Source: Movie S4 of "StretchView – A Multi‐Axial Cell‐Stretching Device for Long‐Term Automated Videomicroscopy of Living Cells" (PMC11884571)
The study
The authors build a vacuum-driven silicone (PDMS) device that stretches cells cultured on a thin, collagen-coated membrane while they are imaged automatically, and test it on monolayers of MDCK (dog kidney epithelial) cells.

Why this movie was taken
To follow a cell-cell adhesion protein before, during and after cyclic stretch. Left: phase contrast. Right: background-subtracted epifluorescence of E-cadherin-RFP in the same field, in false colour (dark blue low, yellow high; bar 20 to above 140, arbitrary units). The inset plots E-cadherin fluorescence summed over the whole field, relative to the first frame, against time; the red circle marks the current frame. The side label says whether cells are stretched. Cells are stationary for 0-1 h, cyclically stretched along one axis for 1-4 h (20 s period; 5% strain in the movie legend, 4% in the matching figure), then stationary for 4-5 h. The clock is in hours; 151 frames cover 5 h, so about 2 min per frame. Scale bar 50 µm.

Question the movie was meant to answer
Does the amount or distribution of E-cadherin in the monolayer differ between the stationary and stretched periods, and if so, when and where?

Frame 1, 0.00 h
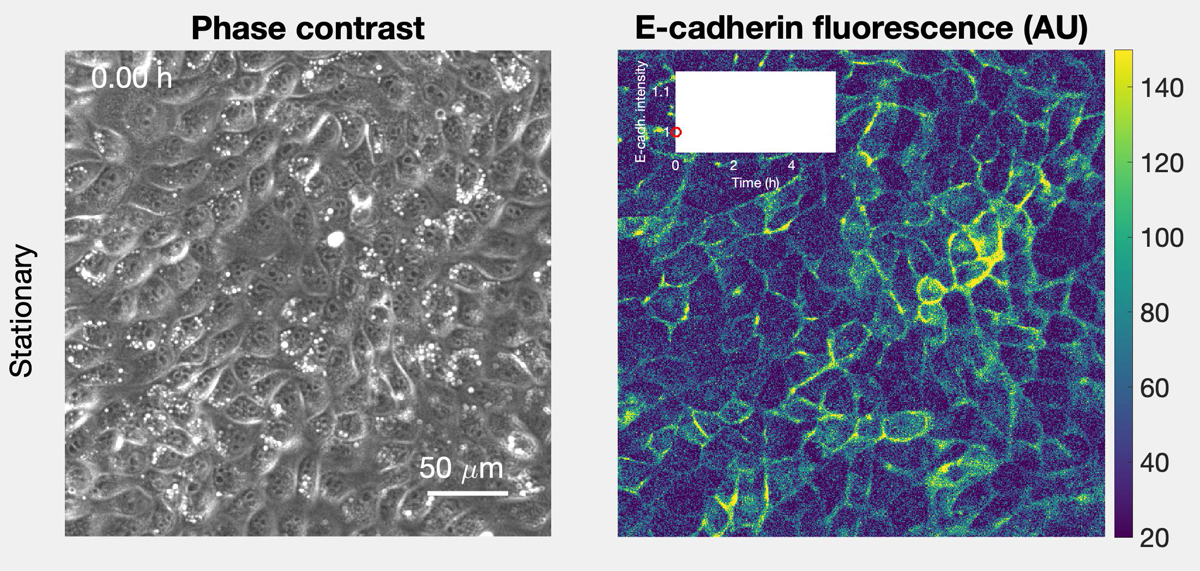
These MDCK cells form a confluent kidney epithelium, a sheet whose cells grip the collagen-coated membrane through integrins and one another through E-cadherin. E-cadherin molecules on neighbouring cells bind each other across the border in a calcium-dependent way, and inside each cell catenins link them to contractile actomyosin, so junctions carry tension through the sheet. The junctional pool is not fixed: in epithelia generally, cadherin is continually delivered, clustered, endocytosed and recycled or degraded, and force can shift that balance. Cyclic stretch will test whether the cells then hold more E-cadherin, less, or the same amount in different places.

At this moment the sheet is unstretched and intact, with nuclei and dark nucleoli visible in closely packed cells and no obvious gaps. Many cells carry phase-bright granules around the nucleus, probably lipid droplets or vesicles. E-cadherin-RFP outlines most cells as a continuous mesh, with a weaker diffuse signal over some cell bodies. A few neighbouring cells have much stronger borders, probably because they express more of the tagged protein, although denser clustering or taller, overlapping contacts could contribute. The summed signal is 1 by definition here, so the coming stationary hour must supply the real baseline, including any drift without stretch.

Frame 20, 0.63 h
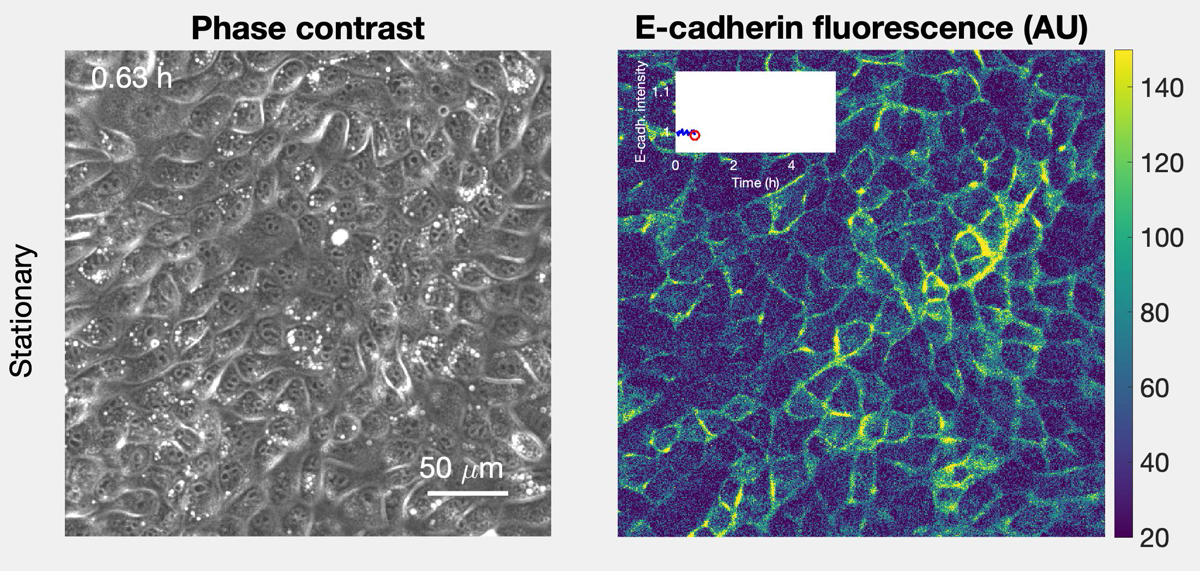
Without any imposed stretch, the MDCK sheet is already remodelling its junctions while holding its E-cadherin total nearly constant. The summed signal wavers around 1 and now sits only slightly below it, within the earlier scatter. Delivery and removal of tagged cadherin are therefore probably close to balance, with little net bleaching.

One already rounded cell in the lower part of the sheet, carrying only two or three granules, divides. Its elongated E-cadherin outline pinches into two lobes by about 0.20 h. Phase contrast shows paired rounded daughters at 0.33-0.43 h, and they have flattened back among their neighbours by 0.63 h. No gap opens, and E-cadherin still outlines the pair, as expected if the neighbours stay attached while the cleavage ring, probably contractile actomyosin, pulls inward.

Elsewhere, cells change shape and the strongest borders bend and shift, though largely within the same groups, which fits persistent differences in expression. Redistribution alone will therefore not indicate a stretch response.

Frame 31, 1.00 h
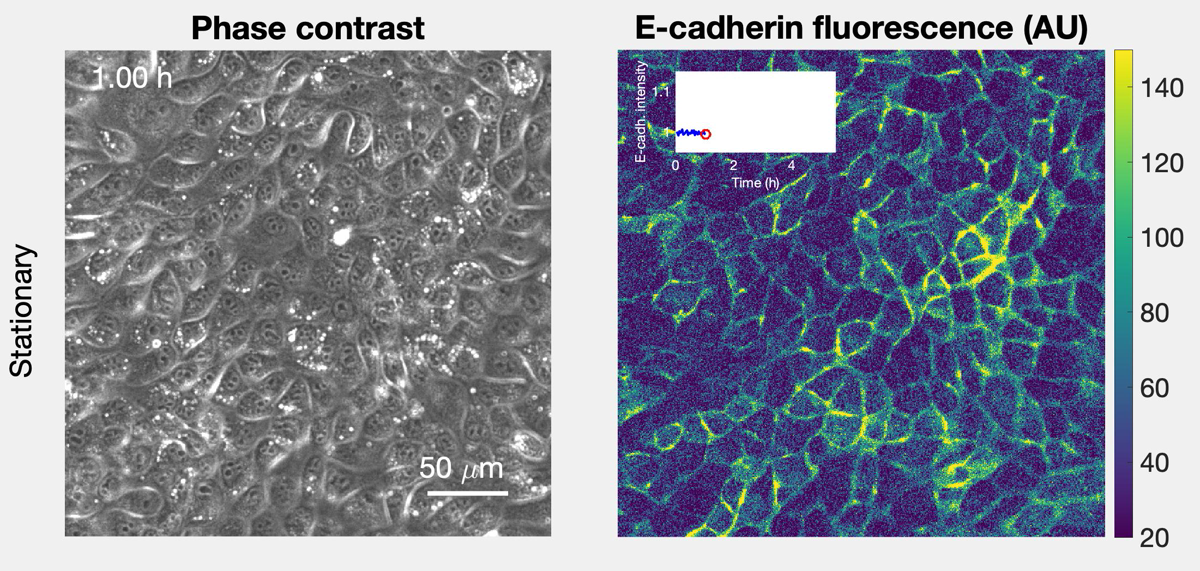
The unstretched sheet reaches the end of its control hour with its E-cadherin amount essentially unchanged, while individual contacts keep adjusting. The summed signal stays within about one percent of 1, without a sustained rise or fall. This strengthens the case for near-balanced turnover and little net bleaching, although the whole-field sum cannot show how fast molecules exchange or whether local gains and losses cancel.

Locally, contacts change length and angle. The small compartment beside the strongest E-cadherin group widens slightly, and a narrow, pointed cell near the centre loses part of its phase-bright rim, probably because it flattens, while the short E-cadherin border at its tip persists. The cell therefore changes height or shape without giving up its contact. Cell crawling and fluctuating actomyosin tension could drive such adjustments. The strongest groups persist and no gaps open, so adhesion keeps pace with movement. A stretch response would need to exceed this scatter persistently, or show a spatial pattern absent from this hour.

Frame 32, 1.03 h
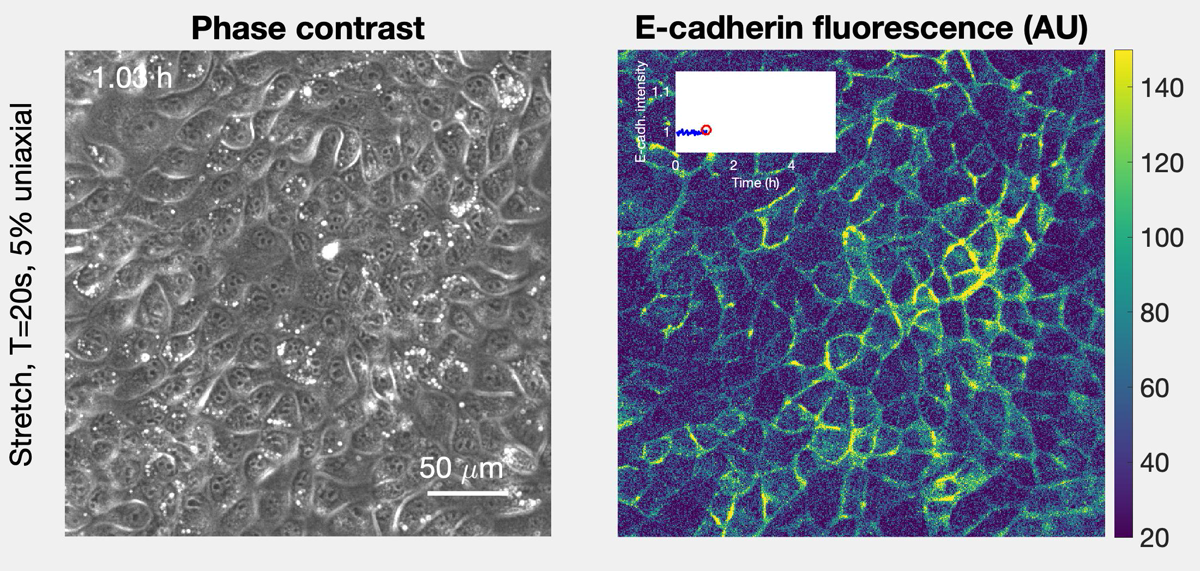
The MDCK sheet has just entered cyclic stretch, and it moves with its membrane as one connected layer. The whole group of cells shifts together by roughly 11 µm in about two minutes, far faster than MDCK cells usually crawl, so the membrane has carried them passively. Nuclei, granule clusters and neighbours can be matched across the step and no gaps open, so the adhesions have withstood the first handful of cycles at most.

The spacing between cells changes by less than about 0.3% along any direction, far below the imposed 4-5%. This frame therefore catches the sheet near its resting length, between pulls, and reports what cycling leaves behind rather than the stretched shape.

E-cadherin-RFP keeps its pattern, with the same strong groups and no new diffuse pool or directional bias in the borders. The summed signal rises slightly above 1, by about one percent, comparable to the control hour's scatter. New synthesis would probably be too slow to explain this, and the shift brings slightly different cells into the field. Catenins and actomyosin at the junctions may already be sensing load, but no cadherin response is visible yet.

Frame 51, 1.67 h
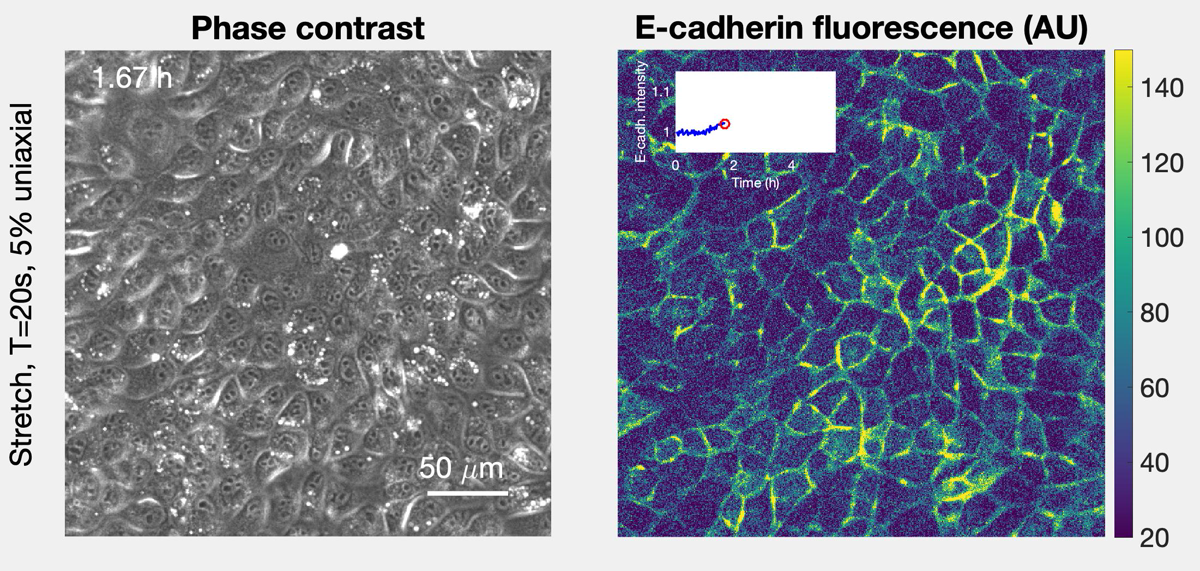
The stretched MDCK sheet begins to hold slightly more tagged E-cadherin while its junctional network stays connected. The summed signal sits near 1.01 for the first twenty minutes of cycling, then climbs to roughly 1.02. The gain is small, but unlike the control hour's scatter it is sustained. Its start cannot be dated closely: a steady rise beginning with stretch fits as well as a small step, when new cells entered the field, followed by a climb from about 1.2-1.3 h.

The strongest groups persist, and some contacts intensify locally. A compact patch beside the strongest group brightens and stays bright from about 1.47 h, and a border in the upper part of the sheet strengthens by 1.57 h. Borders elsewhere bend and lengthen, with no obvious alignment or gaps.

Repeated load may favour cadherin delivery or clustering, or slow its removal. In other epithelia, tension on cadherin-catenin complexes recruits vinculin and actin, stabilising contacts. New synthesis is possible, but RFP maturation could delay its signal. The sheet also drifts several micrometres, so cells entering the field, focus changes or steeper contacts could contribute; stretch is not yet proven as the cause.

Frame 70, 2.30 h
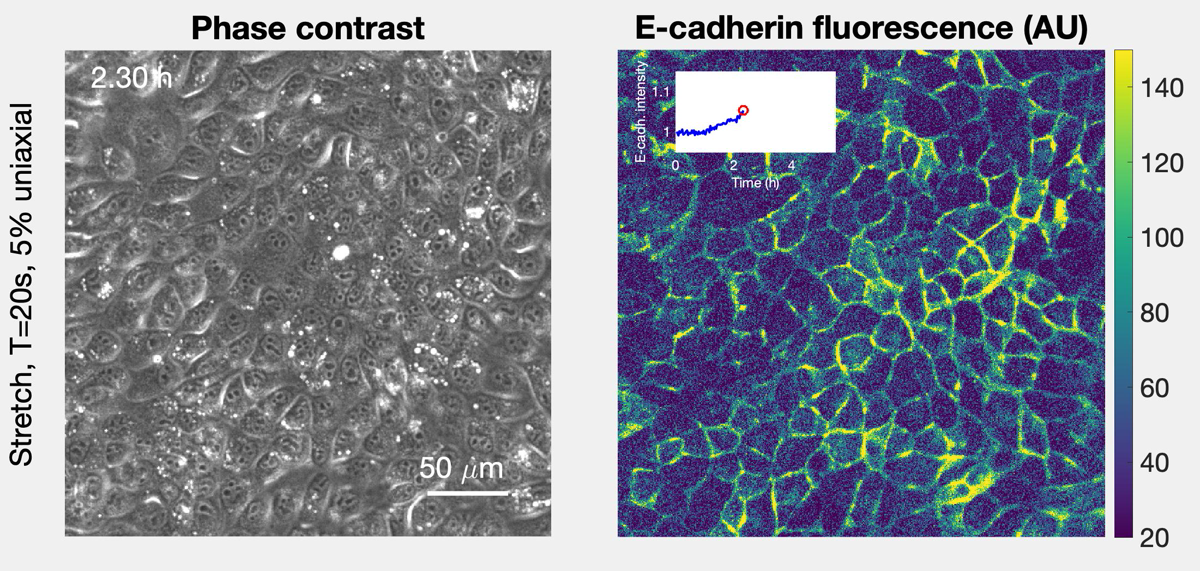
The MDCK sheet keeps accumulating tagged E-cadherin as cycling continues, and the summed signal climbs from about 1.02 to 1.05, now well outside the control hour's scatter. It pauses near 1.03 from about 1.8 to 2.1 h before climbing again. A slow climb over tens of minutes fits a small, lasting imbalance between delivery and removal better than a sudden release of a stored pool. Slower degradation, or recycling that rescues cadherin from it, could produce this, and newly made, matured protein becomes more plausible with time.

The cells do not lock in place while this happens. The long, strong border curving through the brightest group shortens and becomes more angular, and the small compartments beside it rearrange, probably as actomyosin shortens some contacts and others extend. The same groups stay strongest and no clear alignment or gap appears. Since stretch began, borders have brightened on average by about 5% while cell interiors have dimmed by about 3%, so the gain is junctional, and its true size is probably larger because the strongest borders saturate the display.

Large landmarks move little now, which weakens drift as an explanation. Crowding, taller contacts or focus remain possible, and the recovery hour will help test whether stretch is responsible.

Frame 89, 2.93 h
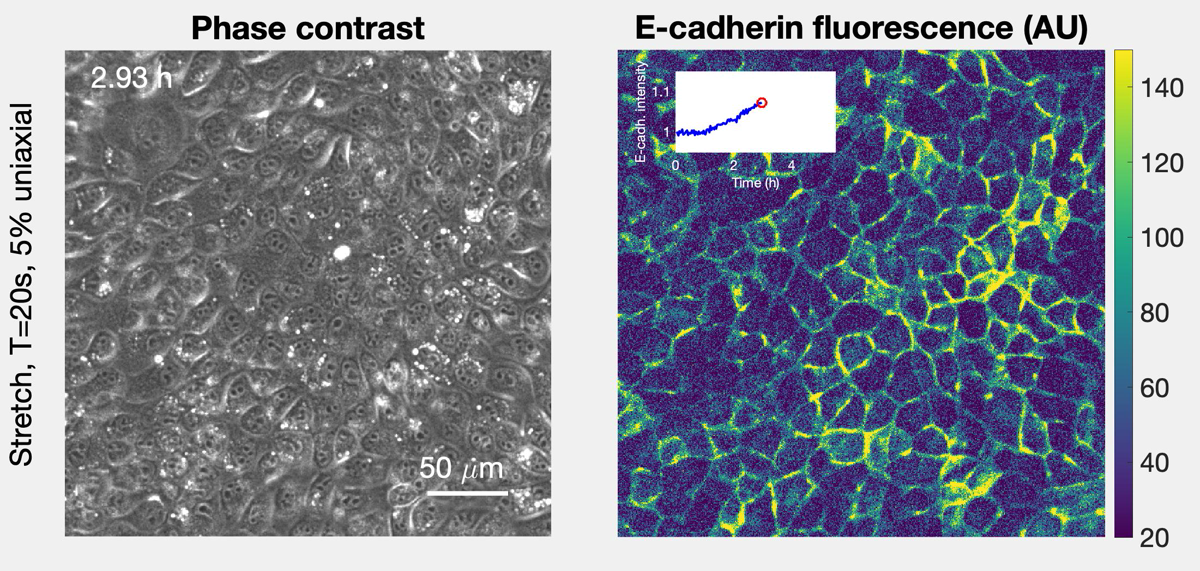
The MDCK sheet keeps gaining tagged E-cadherin under cyclic stretch at a nearly even pace: the summed signal climbs from about 1.05 at 2.30 h to 1.06 by 2.6 h and 1.07 now, close to 0.04 per hour throughout. Nearly two hours into cycling, it has not settled at a new steady level. Delivery probably still exceeds removal, and newly made, matured protein could now contribute.

Within the strongest group, the long curved border shortens further and a small compartment at its upper end narrows, crowding strong borders together. Actomyosin contraction could do this, concentrating cadherin locally without adding molecules. The compact patch beside the group does the reverse, opening into a broader cell outline with diffuse signal inside, perhaps as a small cell with steep contacts spreads. Such local exchanges alone need not raise the total.

Large landmarks stay nearly in place, further weakening drift as an explanation. Neither gaps nor clear alignment appears, so the sheet remains cohesive while cells rearrange.

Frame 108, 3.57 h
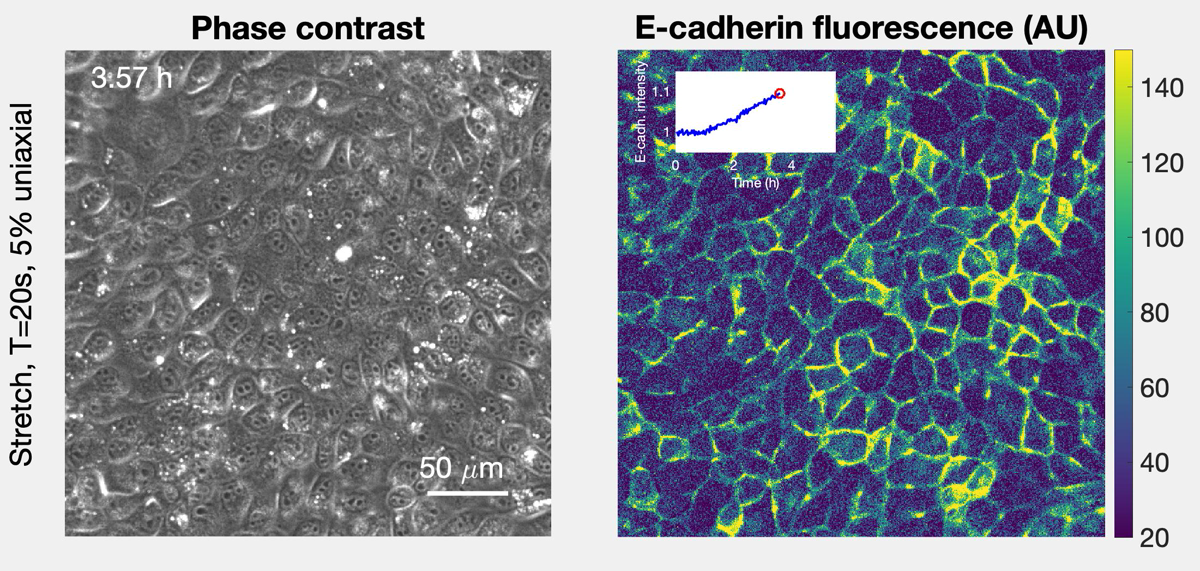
The MDCK sheet keeps accumulating tagged E-cadherin after two and a half hours of cycling. The summed signal climbs from roughly 1.07 to nearly 1.10, at about the same pace as before, with no clear plateau. Borders are now about a tenth brighter than at stretch onset, while cell interiors are about 4% dimmer, so some cadherin may have moved from cell bodies to contacts. That interior loss is too small to supply the whole gain, unless background subtraction hides part of the diffuse pool. The rest would need slower degradation or extra synthesis. Published estimates of E-cadherin's half-life run from minutes to hours (PMC8699259), and a rise this slow suits the long end of that range.

Locally, a weak, broken contact above the strongest group fills in as a continuous, curved border, a plausible site of cadherin recruitment. In the strongest group, a broad patch resolves into narrower borders around small cells, while the compartment above narrows, probably through contact remodelling. Elsewhere the pattern is largely kept, without gaps or clear alignment. Crowding, focus and slow drift independent of stretch remain possible.

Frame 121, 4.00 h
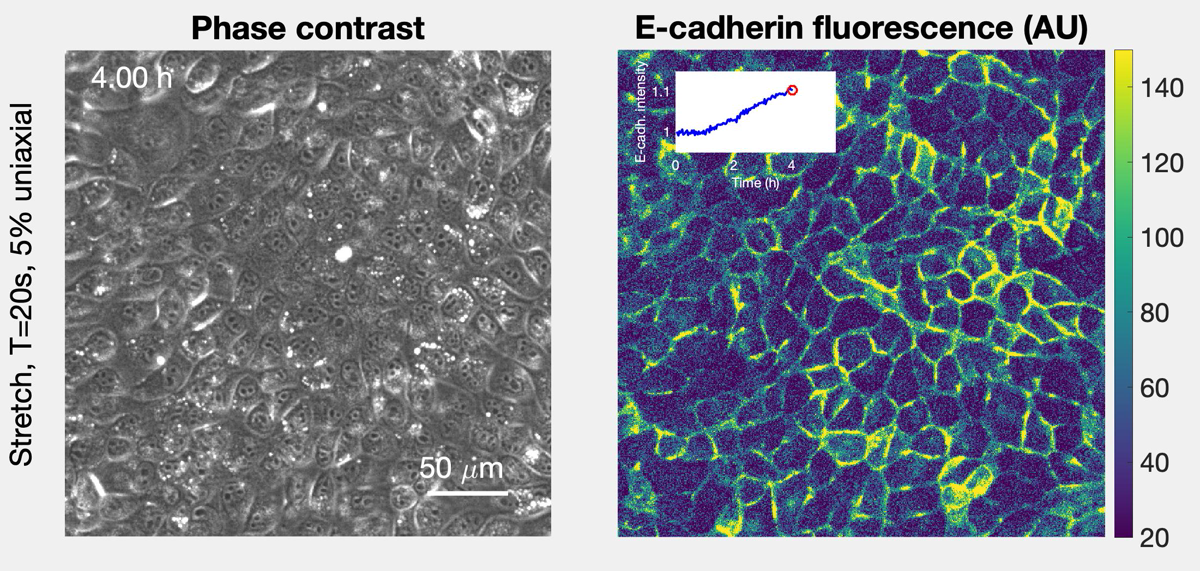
The MDCK sheet ends its three hours of cycling with about a tenth more tagged E-cadherin than it started with. The summed signal pauses just under 1.10 until about 3.75 h, climbs to about 1.11 by 3.9 h, then wavers there to the last stretched frame. Removal may be catching up with delivery as the pool grows, but similar pauses came earlier in the climb and each gave way to further gain, so no slowing can yet be claimed.

In the strongest group, cells separate into clearer polygons as broad patches between them thin into borders. To one side, a wedge-shaped cell with diffuse signal gains a longer, straighter, strong edge, probably from contact extension under tension. These shifts show redistribution, not where the extra protein arose. No gaps or common alignment appear.

The recovery hour will help: an immediate drop would suggest a geometric or optical effect, a slow decline a reversible turnover change, and renewed steady rise a stretch-independent drift or lasting response.

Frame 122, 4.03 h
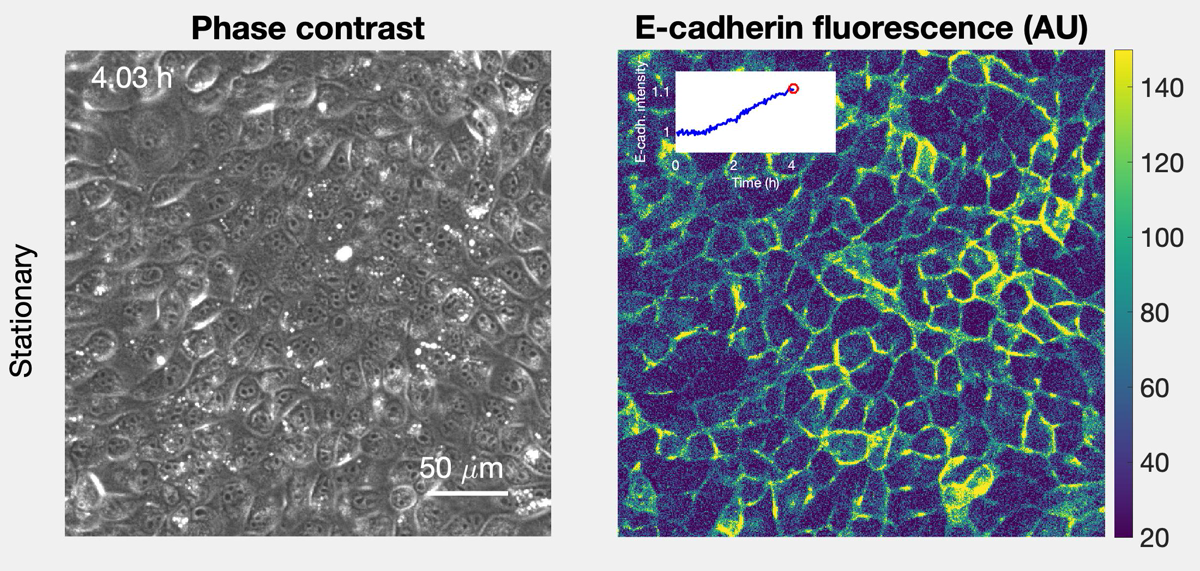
The MDCK sheet keeps its extra tagged E-cadherin as cycling stops: the summed signal stays at about 1.11, within its recent scatter, and the same junctions remain strongest. The gain therefore does not vanish with the imposed motion. That is a weak test of optical or geometric effects, because spacing between cells differs by less than 0.1% across the stop: the last cycled frame already showed the sheet near its resting length. Two minutes is also too short for altered synthesis or degradation to shift the total much.

Nuclei, granules and neighbours keep their places, and no gap or recoil appears. The jump at stretch onset has no counterpart here, so it was probably a lasting settling or repositioning of the membrane rather than reversible strain. Because the same cells are compared across the stop, the coming hour is a cleaner test. Junctional actomyosin may already be relaxing from cyclic load, but no response shows yet.

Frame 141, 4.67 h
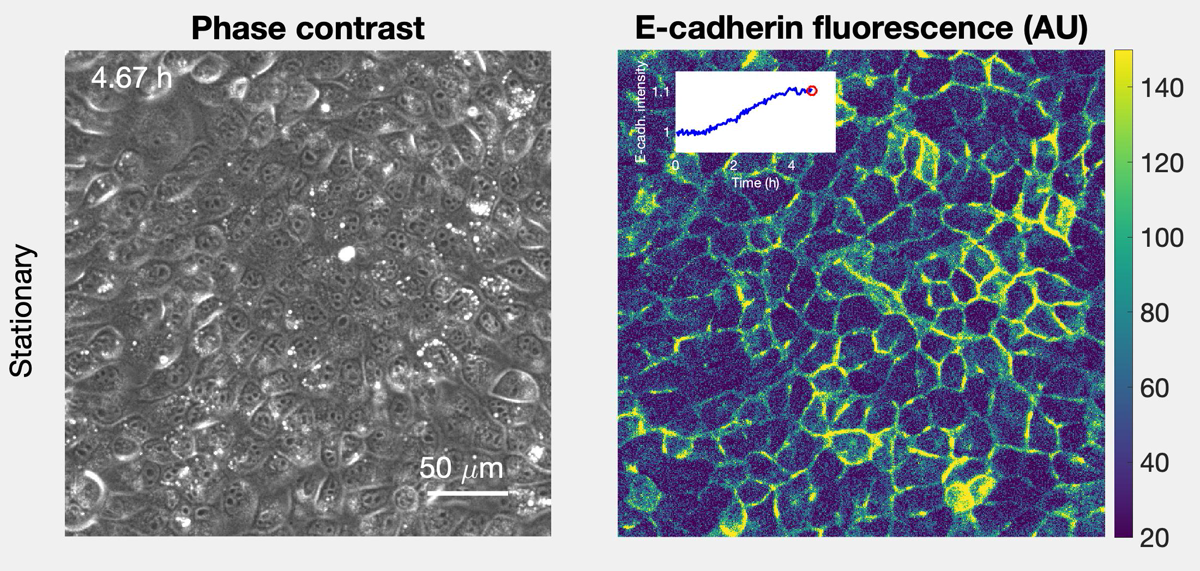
The MDCK sheet keeps its extra tagged E-cadherin without cyclic stretch but stops adding to it. The summed signal dips briefly near 4.2 h, recovers, and holds around 1.10-1.11, whereas cycling earlier added about 0.02-0.03 over a similar time. This argues against a steady, stretch-independent drift, although a single field cannot exclude that the pool happened to saturate as cycling ended.

The absence of a decline does not show permanent stabilisation. If the half-life is several hours, the long end of published estimates (PMC8699259), normal turnover would remove only about 0.01 of the excess in this interval, within the scatter. If stretch had mainly raised synthesis, maturing RFP might have kept the signal rising briefly, so its absence weakly favours slowed degradation.

Contacts still remodel: near the lower edge, an open, strongly outlined cell pair compacts into a filled patch, probably as the cells narrow or steepen, and a Y-shaped contact below the strongest group sharpens. To one side, a cell gains a phase-bright rim, probably rounding or doming. No gaps open.

